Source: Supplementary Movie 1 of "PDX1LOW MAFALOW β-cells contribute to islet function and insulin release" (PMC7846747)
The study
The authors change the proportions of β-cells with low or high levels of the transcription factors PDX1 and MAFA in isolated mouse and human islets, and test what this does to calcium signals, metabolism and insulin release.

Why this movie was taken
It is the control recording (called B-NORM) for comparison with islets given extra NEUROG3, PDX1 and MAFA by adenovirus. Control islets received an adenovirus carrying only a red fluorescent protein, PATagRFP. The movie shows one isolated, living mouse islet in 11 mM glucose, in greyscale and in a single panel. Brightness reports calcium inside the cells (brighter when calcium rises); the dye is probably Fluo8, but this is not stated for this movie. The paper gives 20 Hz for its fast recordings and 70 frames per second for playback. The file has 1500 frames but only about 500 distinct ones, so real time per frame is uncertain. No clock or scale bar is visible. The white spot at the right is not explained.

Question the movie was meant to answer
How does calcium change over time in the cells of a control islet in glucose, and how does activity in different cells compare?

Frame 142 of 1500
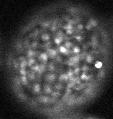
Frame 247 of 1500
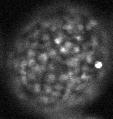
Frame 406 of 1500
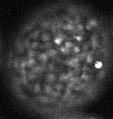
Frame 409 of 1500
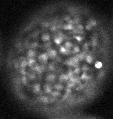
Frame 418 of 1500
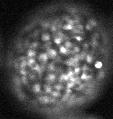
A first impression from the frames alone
A small set of cells flares at a reproducible late phase of every pulse. The cell on the right of the central cluster brightens briefly in the opening decline and in all three complete pulses (near frames 145, 585, 924, 1252), while coupled cells are fading. The other small cells flare at about the same phase after each complete pulse. For the complete pulses its delay from shared onset is about 59, 59 and 55 distinct images, while the shared half-height widths vary more (65, 70, 52). The flare may therefore be timed by the onset or the start of repolarisation, not by how far calcium has fallen. Release from paracrine inhibition is one explanation. Differently coupled β-cells, or a delayed β-cell product or ion change, are others. With only three complete pulses this is a lead, not a result.

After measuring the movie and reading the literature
Some islet cells flash when β-cells switch off
In one mouse islet, 14 picked-out spots that barely respond when most cells light up together each give a calcium flare just as the others start to fade, in all three complete pulses, which resembles the published behaviour of glucagon-making α-cells.

Three things cannot be tested in this recording: what the flaring cells are, what makes them flare, and which event sets the clock. The pattern also failed to repeat in the one comparable movie.

What is seen is clear. Most cells of this control islet brighten together, hold a plateau and fade, as coupled β-cells do. The cell right of the central cluster hardly moves at that onset (6-8 grey levels, against 53-113 in eight β-like spots), then peaks at frames 142, 583, 925 and 1252, 40-51 grey levels above its previous level, with noise of 3.4. The raw signal rises while its surroundings fall, and drift is at most 0.2 px. It has company: 14 of 14 chosen spots flare in all three complete pulses, 12 of 14 also in the opening fall, and 0 of 8 β-like spots. The spots were chosen for flaring, so unselected counts matter: 14 regions at the true falls against none 40 images later, and 21 residual regions against 0.26 at random times. A strict automatic list of bright cells finds only 3 of 78, so the number of whole cells is uncertain. A few spots also fire during plateaus.

The timing claim is undecided. The main cell peaks 58, 60 and 55 images after onset and 11, 10 and 9 after the steepest fall; plateaus barely vary (47, 50, 46). Onset, fall and calcium level all fit.

The best explanation, about 60%, is α-cells escaping inhibition. Labelled mouse α-cells in 10 mM glucose activate globally after β-cells turn off, at a fixed delay from β-cell activation (PMC9240067), and this islet type contains them (Fig. 1k,m). Against it: no label, narrow flares, in-phase α-cell calcium at 20 mM glucose (PMC4539996), and Movie 5. There, 0 of 70 candidates flare late, although injected flares of the main cell's size are recovered in 66 of 70 nearly silent simulated cells; weaker flares could be missed. Weakly coupled β-cells and δ-cells remain rivals, both harder to reconcile with near-silence at onset.

The source paper analyses coordination; in the passages, supplements and figures examined it does not report this class. What remains new is little: a probable unlabelled example, in one islet, of known α-cell phase-locking. Its use is as a caution that dye-loaded 'β-cell' networks may include other cell types (inference). Staining, somatostatin-receptor block and pulses of varied length would settle identity and clock.

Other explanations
1. Weakly coupled or uncoupled β-cells, about 20%. For: Movies 5 and 6 contain cells on their own schedule; spot 50,57 does step at onset and fire in plateaus. Against: independent cells would not align with 4 of 4 falls (random-time mean 0.26 regions), and coupling should pull them up at onset. Not excluded without gap-junction block.

2. δ-cells or another non-β type with rebound firing, about 13%. For: Fig. 1l,n shows δ-cells in B-NORM islets, δ:β about 0.1. Against: δ-cells are described as gap-junction coupled to β-cells with similar calcium, so should rise at onset.

3. A delayed β-cell product or ion change exciting the cells, about 6% as sole cause. For: fairly constant lag. Untested; overlaps with the main explanation.

4. Imaging artefact, under 1%. Against: raw rise above 10 noise SD with falling surroundings, drift at most 0.2 px, 0 regions at +40 images.

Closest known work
NEAREST: PMC9240067 (opened), 2022. Same: mouse islets in 10 mM glucose; a second population lights up after β-cells turn off, fixed delay of about 20 s from β-cell activation, inhibition proposed. Differs: α-cells labelled, 21 islets, 658 cycles; here unlabelled spots, one islet, 3 complete pulses, narrower flares. LEFT AS NEW: little; a probable unlabelled example inside a dye-loaded 'β-cell' recording, with finer sampling within the pulse.

PMC4539996 (opened), 2015: submembrane calcium of α- and β-cells in phase at 20 mM glucose; conflicts on calcium, while citing antisynchronous glucagon release.

PMC5767697 (abstract and one passage), 2017: light activation of β-cells suppresses α-cells through coupled δ-cells and somatostatin; supports the mechanism, does not show these flares.

PMC3471958 (search abstract only, not opened): labelled α-cell calcium; less close.

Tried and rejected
Movement, scattered light, subtraction: rejected by raw traces and drift. Chance: rejected by random times and the +40 shift.

Counting whole cells automatically: failed as a count, 3 of 78 bright centres; reported rather than discarded.

Onset versus fall versus level: undecided.

Movie 5: bumps in the islet mean coincide with the neighbouring islet's pulses and are probably its scattered light. Residual 'late' spots were in-phase cells that were saturated or slow to decay. The late-peak tests gave 0; injected flares set their sensitivity. The neighbouring islet drifts through all phases and is no positive control.

Real time from Fig. 4d: not secure.

